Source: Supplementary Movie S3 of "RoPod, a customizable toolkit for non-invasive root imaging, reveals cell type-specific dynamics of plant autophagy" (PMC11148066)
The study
The authors grow Arabidopsis seedlings in a 3D-printed chamber with a built-in cover glass (RoPod), so that roots can be filmed for hours without remounting, and use it to follow autophagy in living roots.

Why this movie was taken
To follow an autophagy marker over time in root epidermis under drugs that act on the pathway. Wild-type seedlings express pHusion-ATG8a (GFP-RFP tandem tag), shown in grey (apparently the GFP channel only). ATG8 is diffuse in the cytoplasm and is incorporated into autophagosomes, seen as puncta, when autophagy is active. Three panels, different roots: left, vehicle (DMSO); middle, 500 nM concanamycin A (ConA), which inactivates degradative enzymes in the vacuole; right, 500 nM AZD8055 (AZD), a TORC1 inhibitor used to induce autophagy. Drugs were added just before imaging. Side bars mark non-hair (magenta) and hair (green) cell files. Confocal maximum projections of stacks about 100 µm deep, start of the differentiation zone. Clock in h:min:s, 00:00:00 to 14:47:24. Scale bar 50 µm.

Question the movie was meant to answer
How do the distribution and brightness of the marker behave over time in each treatment and in the marked cell files?

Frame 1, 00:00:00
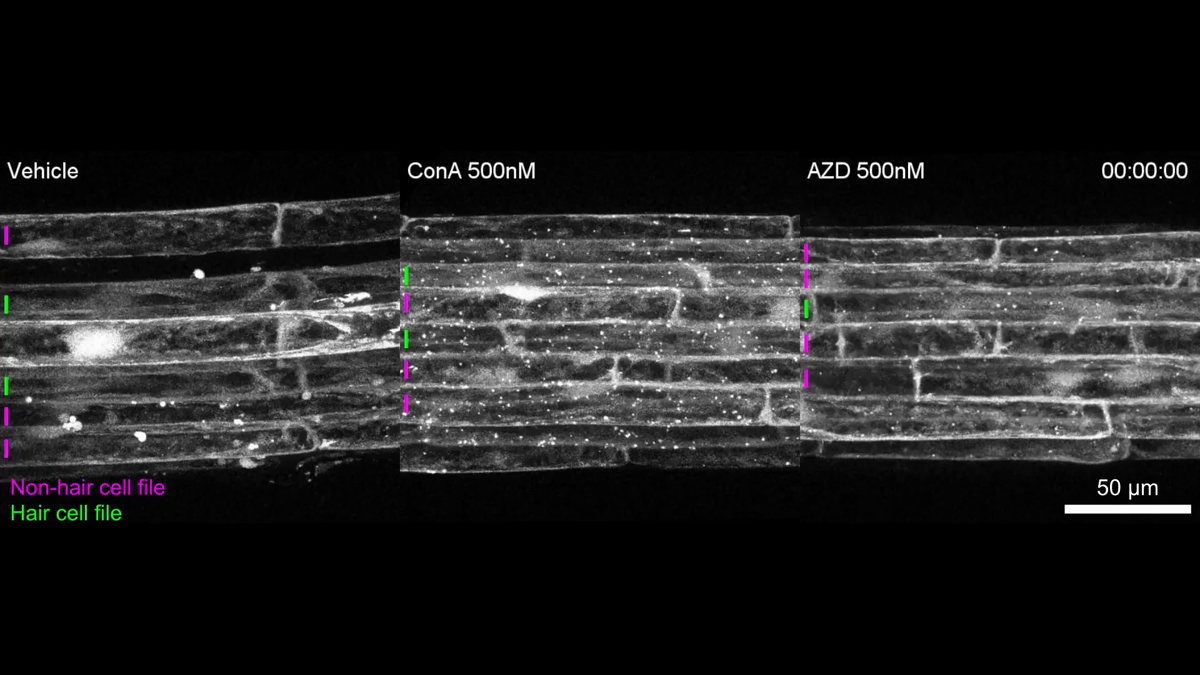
These are epidermal cells leaving elongation, each with a large central vacuole that presses the cytoplasm into a thin layer. Diffuse ATG8a therefore outlines the long side walls and end walls around darker interiors, with broader glows that are probably nuclei or thicker cytoplasm. When autophagy is active, ATG8 is attached to lipid on the growing autophagosome membrane, concentrating into a punctum. The autophagosome then fuses with the vacuole and delivers an autophagic body, which is digested while acid quenches its GFP.

The drugs test the two ends of this route. AZD removes TORC1's restraint on autophagosome formation. ConA blocks the vacuolar proton pump, so hydrolases fail and delivered GFP should stay visible. Puncta could thus rise through faster production or slower removal.

At time zero, the AZD root is still mostly diffuse, with scattered puncta, several of them in the marked hair file, consistent with basal autophagy. The vehicle root has few small puncta; its large bright bodies are too big for typical autophagosomes. The ConA root already carries many puncta in both file types. The drug may have begun acting before the first stack, or this root may have started higher; without a pre-drug frame, these cannot be separated. Projection through depth also prevents assigning puncta to cytoplasm or vacuole.

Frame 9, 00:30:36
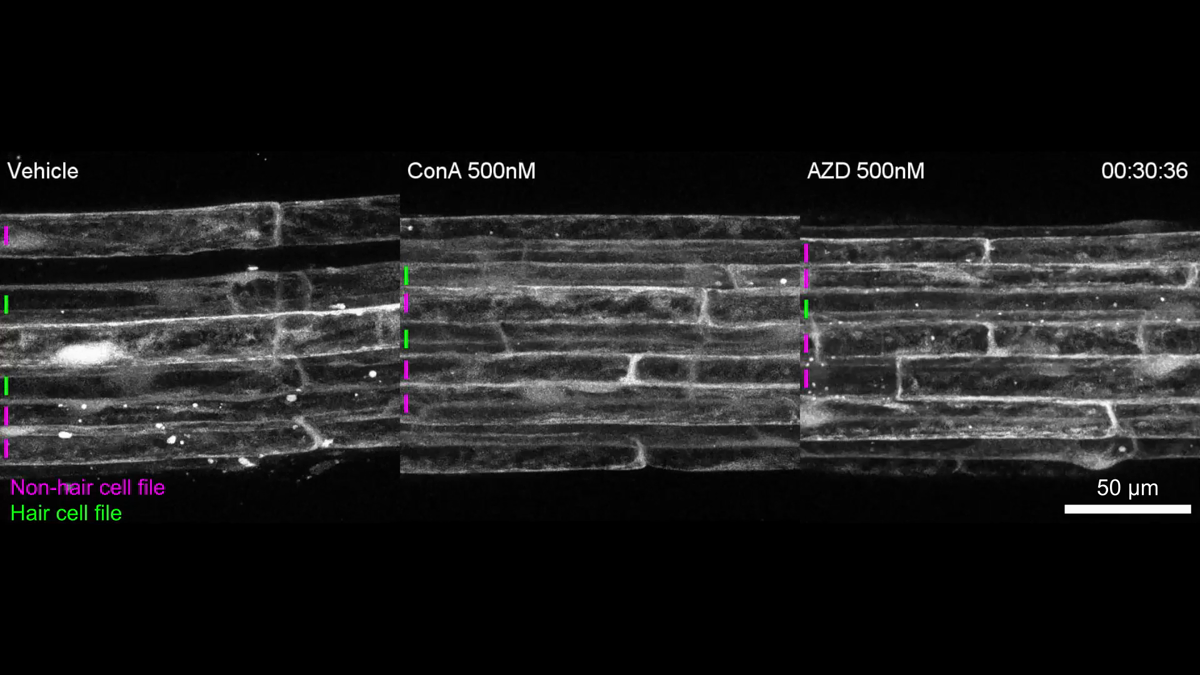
The ConA root clears most of its initial puncta instead of accumulating them. They are halved by 00:15:18 and nearly gone from both file types by 00:30:36, while the same end walls stay in view and diffuse ATG8a still outlines the cells, so these cells were not simply replaced by others. This weakens the earlier suggestion that ConA had already begun trapping undegraded bodies. More likely, this root started with a temporary burst of autophagosomes, perhaps from handling, which then reached vacuoles still acidic enough to quench GFP. That would mean ConA acts slowly here; in root cortex, the same dose preserved bodies within 30 minutes [PMC5572379]. Reduced formation or a shift in sampled depth could also contribute; GFP alone cannot show which.

The AZD root shows no rise either. Its puncta fall by roughly a third, most clearly in the hair file, which fits a weaker version of the same settling, so TORC1 inhibition has no visible output yet. In the vehicle root, the large bodies persist, unlike the ConA puncta, supporting their separation from typical autophagosomes. The bright glow in the neighbouring cell becomes narrower and lies nearer one side wall, probably a nucleus or thick cytoplasm shifting around the vacuole.

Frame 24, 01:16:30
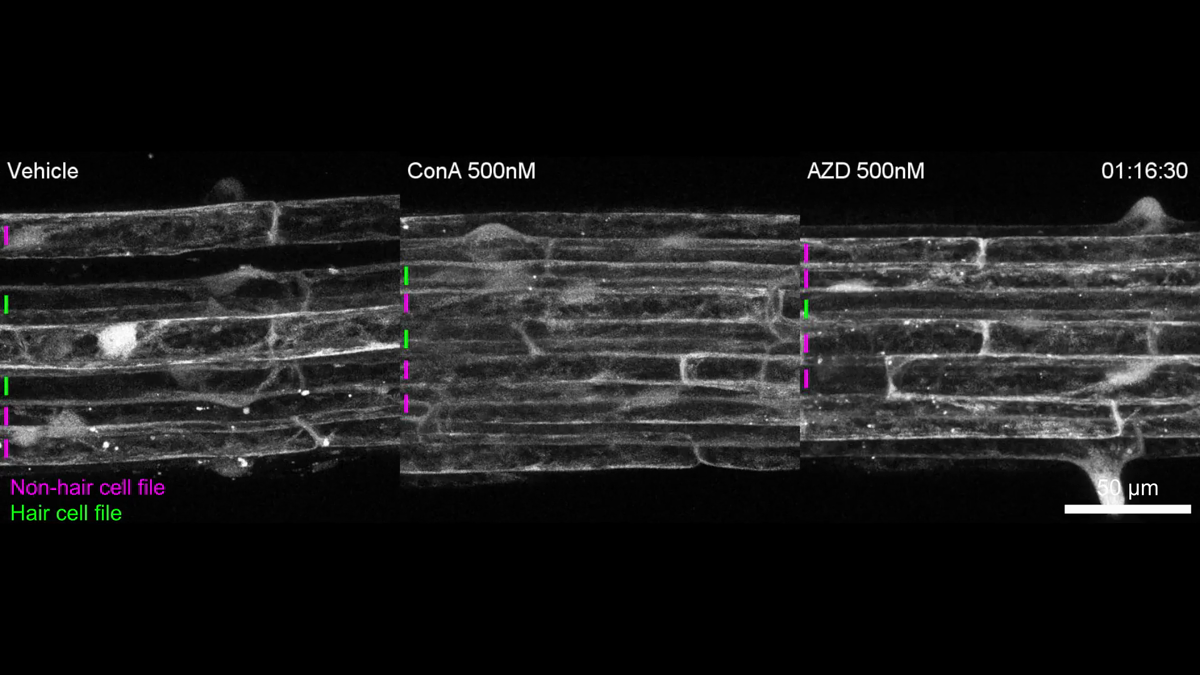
The epidermis is starting to make root hairs while autophagy stays low. In the AZD root, one bulge grows into a tube and a second forms a dome, so TORC1 inhibition has not yet stopped hair initiation or early tip growth. Diffuse ATG8a fills both, as expected where cytoplasm gathers to support wall building. Bulges also appear in the other roots. ConA-root end walls move progressively apart along the root, so these cells are still elongating.

ConA still shows few puncta. AZD shows small scattered ones without a sustained rise, so neither blocked degradation nor induction has a clear GFP output yet. Overall signal has dropped by about a fifth to a quarter in all three roots since the start, vehicle included, so this early dimming is not a drug effect; bleaching or settling of the sample would explain it.

In the vehicle root, the bright glow rounds up and moves from the side wall toward mid-cell, probably a nucleus with its cytoplasm carried along actin. Many large bright bodies slide together past nearly fixed end walls, across neighbouring files, so they are probably surface material outside these cells.

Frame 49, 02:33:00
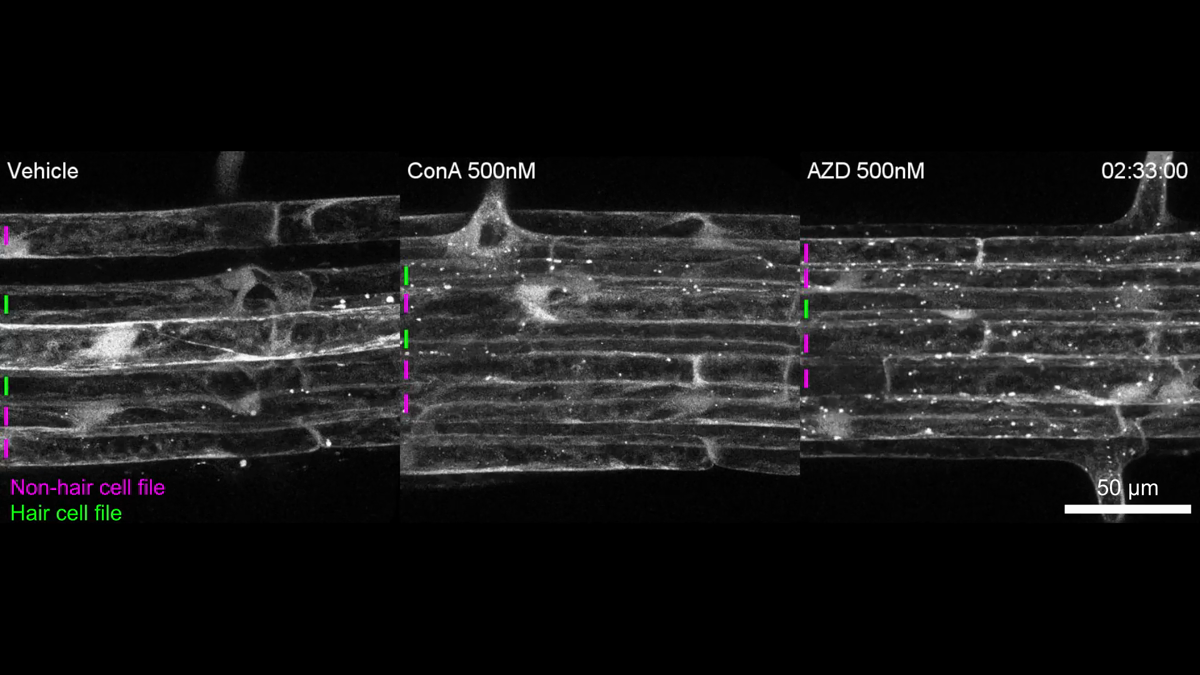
Autophagy now diverges from the vehicle in both drug roots, AZD first. ATG8a puncta multiply in the AZD root from about 01:31:48 and stay abundant, while lateral cytoplasmic outlines fade somewhat. Non-hair files lead; the marked hair file stays low until about 02:17:42 and then catches up by 02:33:00. This fits released TORC1 restraint on the ATG1 complex, which drives ATG8 lipidation and autophagosome formation. Part of the diffuse pool may be used up, though focus or bleaching could also dim it.

The ConA root stays nearly punctum-free until about 02:02:24, then gains small puncta by 02:17:42 to 02:33:00 in both file types and the hair base. Here a marked hair file is among the first to gain them, in line with the higher autophagic flux reported for hair-forming cells after a 2-hour ConA treatment [PMC13197226]. The delay fits basal autophagic bodies slowly accumulating once vacuolar pH rises and GFP survives, but undelivered autophagosomes would look similar.

The vehicle root shows no such rise, so imaging alone does not explain it. Its bright glow keeps changing shape and sends out a cytoplasmic strand, supporting a mobile nucleus. The ConA root's bulge becomes a hair, so tip growth continues there.

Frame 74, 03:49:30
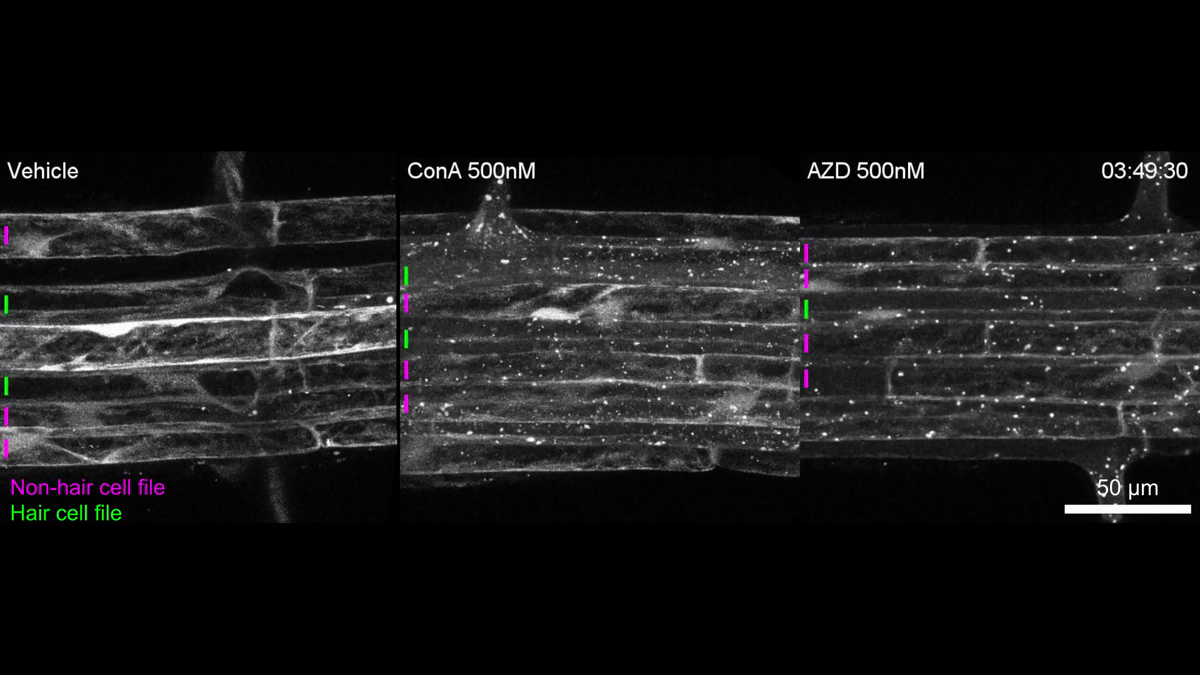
The drug roots now separate in pattern. In the ConA root, ATG8a puncta keep multiplying through 03:49:30 in hair and non-hair files and in the hair base, as expected when delivery continues but vacuolar clearance fails. The previously dark interiors of the hair base and the file beneath it also fill with an even haze and puncta from about 03:03:36. The file evens out more than it brightens overall: its dark vacuolar space gains signal as its outlines fade. This probably reflects GFP surviving in a less acidic vacuole, strengthening the trapping explanation, although cytoplasm entering the projection could look similar.

The AZD root reaches its greatest number of puncta around 03:03:36 and then gains no more. They stay somewhat concentrated along side walls, where the cytoplasm lies, and diffuse ATG8a has clearly dimmed since 02:33:00 while the vehicle holds steady. Probably, sustained formation is being balanced by working vacuoles, with some of the cytoplasmic pool consumed; bleaching alone would not explain it.

The vehicle root stays nearly punctum-free. Its bright nuclear region, probably carried by actin, flattens against a side wall by 03:34:12. Another hair emerges from the root's edge, while dark vacuole-like spaces with thin cytoplasmic rims occupy the hair-file bulges.

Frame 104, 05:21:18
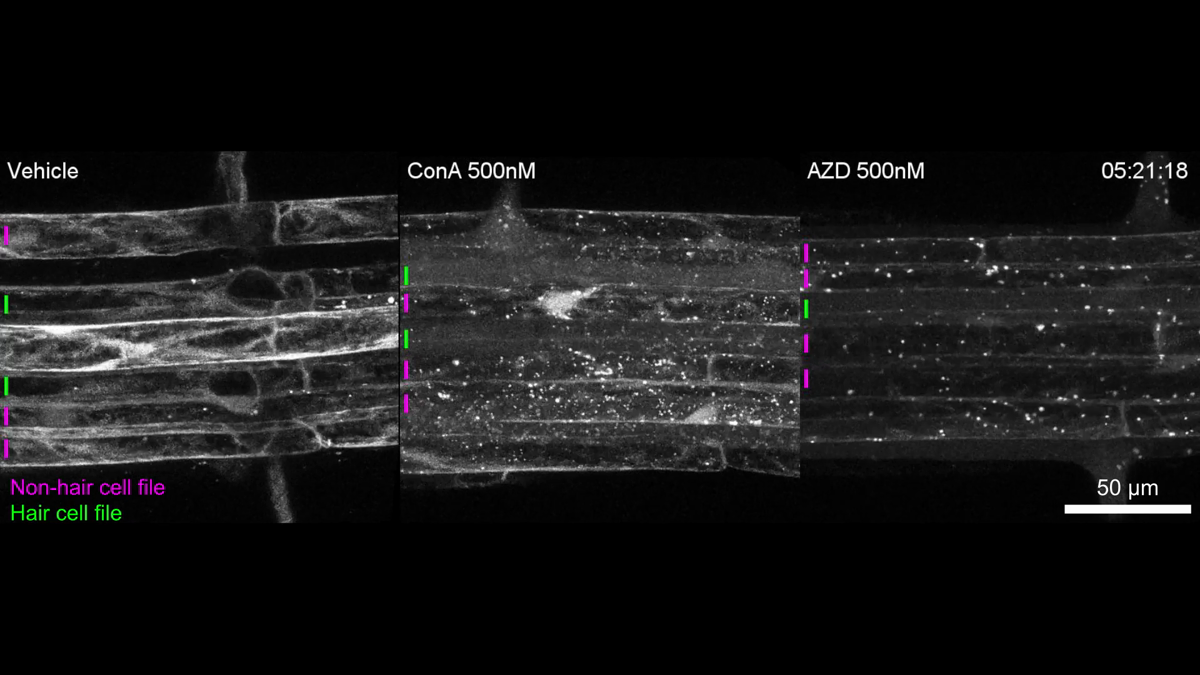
In the ConA root, hair and non-hair cells begin to part. ATG8a puncta crowd into the marked non-hair files, especially from about 04:50:42, reaching roughly 2 to 5 per 100 µm². The hair base loses most of its bright puncta by about 04:35:24, and the adjoining marked hair file falls to well under 1 per 100 µm² and keeps a smooth haze. Non-hair vacuoles are probably still collecting undigested bodies. In the hair cells that clear, fewer bodies may be arriving, or residual hydrolysis may have released GFP into a vacuole that no longer quenches it. The split is not complete, however: one cell of the second marked hair file still holds about as many puncta as the sparsest non-hair file.

The AZD root keeps puncta but loses more diffuse ATG8a, until its end walls barely show. The vehicle root stays bright, making bleaching alone less likely and consumption of the pool more plausible, though focus may contribute. Its marked hair file lies within the range of the non-hair files, so AZD shows no clear file difference here.

The vehicle root still forms few puncta. Its presumed nucleus hugs the side wall through 04:50:42, then by 05:21:18 bright cytoplasm gathers mid-cell, suspended by strands, probably through actin-based movement.

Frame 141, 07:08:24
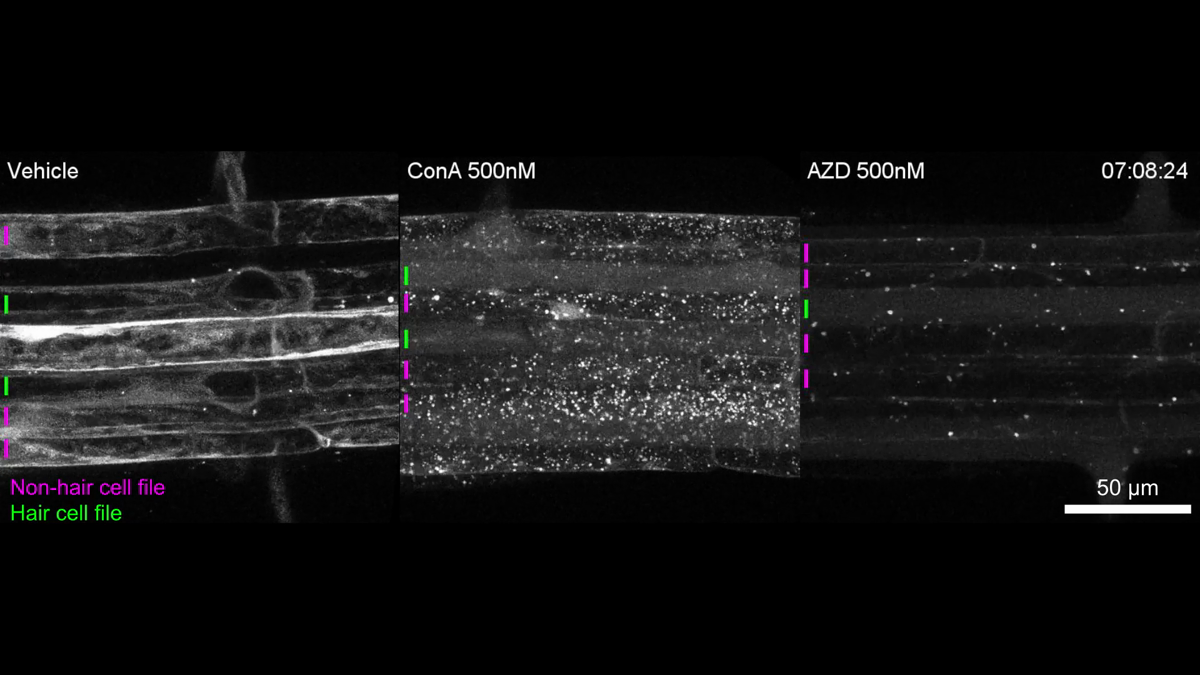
The ConA root is now storing autophagic cargo on a large scale, mainly in non-hair cells. ATG8a puncta become very dense there by 06:37:48 and still more by 07:08:24, roughly 5 to 8 per 100 µm², while side-wall and end-wall outlines and the presumed nuclear glow fade. Total signal hardly changes meanwhile, so cytoplasmic ATG8a is probably moving into vacuoles that cannot digest it rather than being lost. One marked hair file holds almost no puncta but an even haze. The second is split: its haze stops abruptly, probably at a cell boundary, with a nearly punctum-free cell on one side and, on the other, a cell with about half the non-hair density. That favours GFP held inside individual vacuoles over background, but cannot distinguish low delivery from bodies already broken open.

The AZD root loses puncta, mostly after 05:36:36, and many of those left lie along side walls. The earlier balance between formation and clearance is tipping toward clearance, perhaps because the ATG8a pool is running low or formation is adapting; focus could contribute.

The vehicle root still has few puncta. Its mid-cell cytoplasm spreads into strands by 05:36:36, and a bright mass thickens along the side wall by 07:08:24, probably through continued actin-based streaming.

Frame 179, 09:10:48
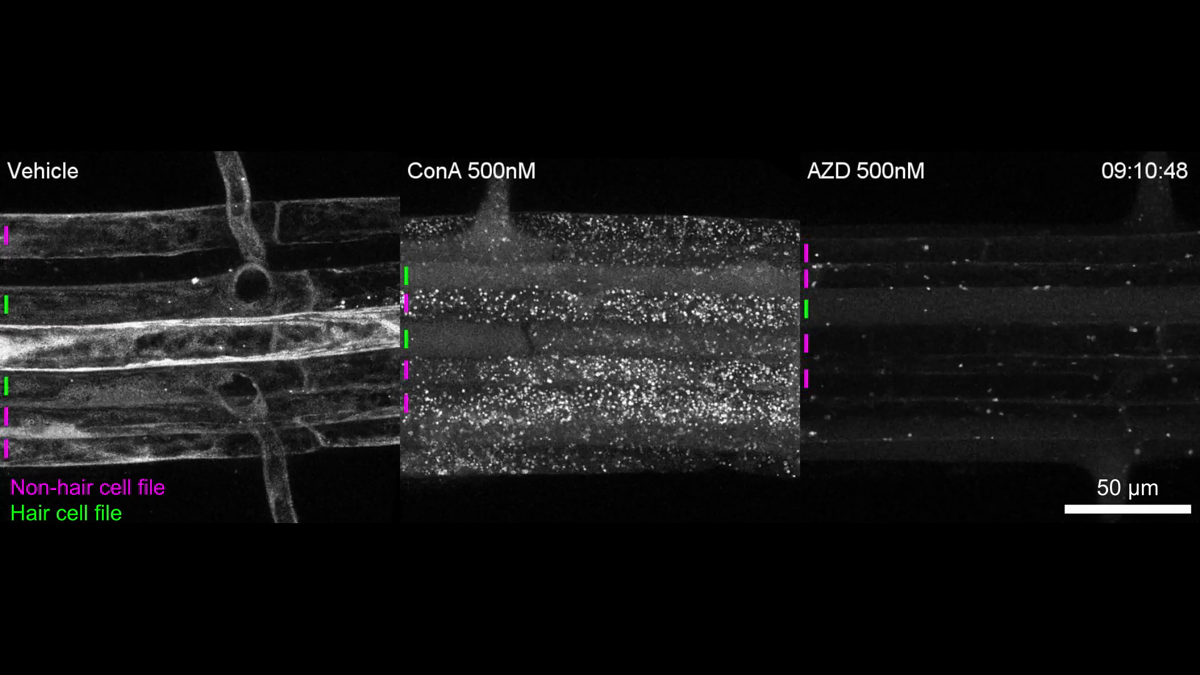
In the ConA root, non-hair cells go on storing autophagic cargo: ATG8a puncta grow denser and cytoplasmic outlines remain weak, as expected if delivery outpaces failed digestion. Part of the brightening, near 08:56, reaches nearly every file and may be a depth change. The brightest presumed nuclear glow fades and is gone by 08:24:54. In the second marked hair file, haze lies on both sides of a thin dark gap at the place of an end wall seen earlier as a bright line. The two sides are therefore separate cells, and the wall region has lost its cytoplasmic ATG8a; the cell with fewer puncta is the smoother one. The ConA hair's tip lies out of view, so its growth cannot be followed.

The AZD root loses more puncta, and those left are sparse, consistent with clearance exceeding formation. Its hair file shows a fainter haze without ConA, but this fades slowly and stands out because its neighbours fade faster.

The vehicle root stays low in puncta. Its hair files, previously dark inside, fill with even signal between about 07:39:00 and 08:24:54, probably cytoplasm entering the projection, since the hairs sharpen at the same time. Even haze in hair files is therefore not unique to ConA. The hairs now connect to the hair-file bulges, whose dark, rimmed spaces are probably hair necks seen end-on.

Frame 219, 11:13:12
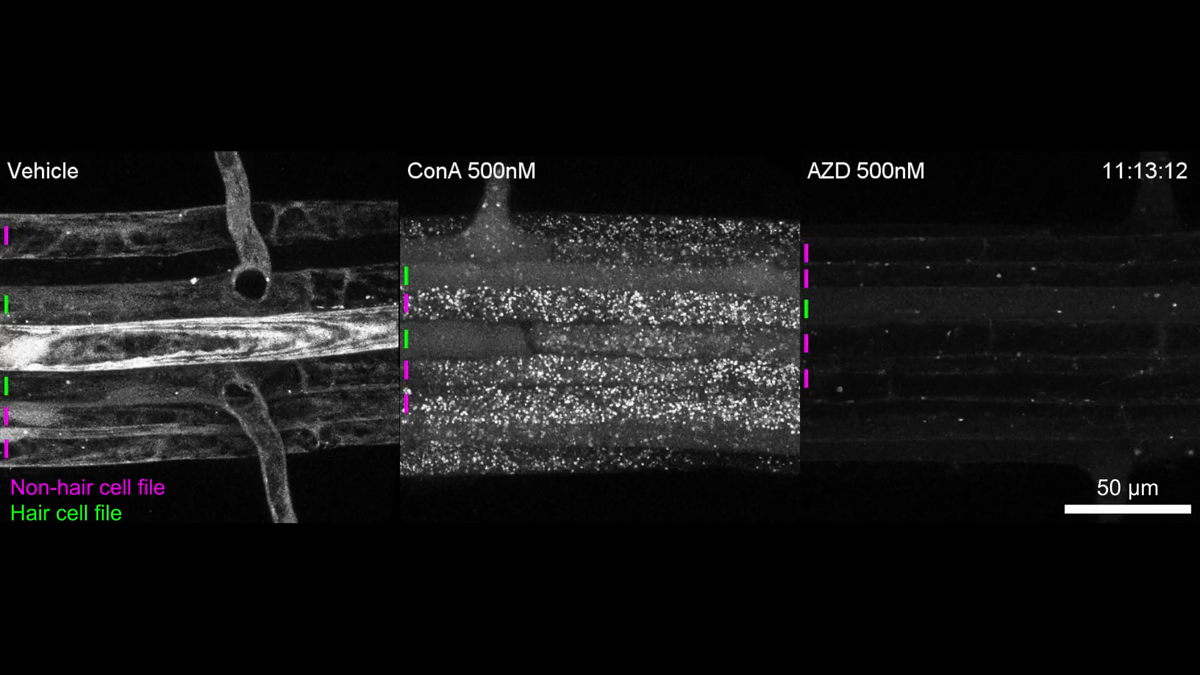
The ConA root seems to be nearing a ceiling in stored autophagic cargo. Its non-hair files remain packed with ATG8a puncta, but their density changes little after 10:12:00. Arrival has probably slowed as the cytoplasmic pool runs down, though overlap in the projection could hide further gains. The marked hair file stays smooth on one side of its cell boundary and punctate on the other, so the amount of cargo held probably differs between cells even within one file.

In the AZD root, the remaining puncta thin and dim by 11:13:12, as expected if working vacuoles keep clearing cargo while little new ATG8a is recruited. Its hair-file haze persists.

The vehicle root still forms only a few transient puncta. In the bright cell, cytoplasm collects mid-cell by 10:27:18, sends a thick strand across the vacuole at 10:42:36, then reorganises again. In a marked non-hair file, another presumed nucleus swells from the side wall to mid-cell by 09:41:24, then drifts along the file, consistent with actin-based transport.

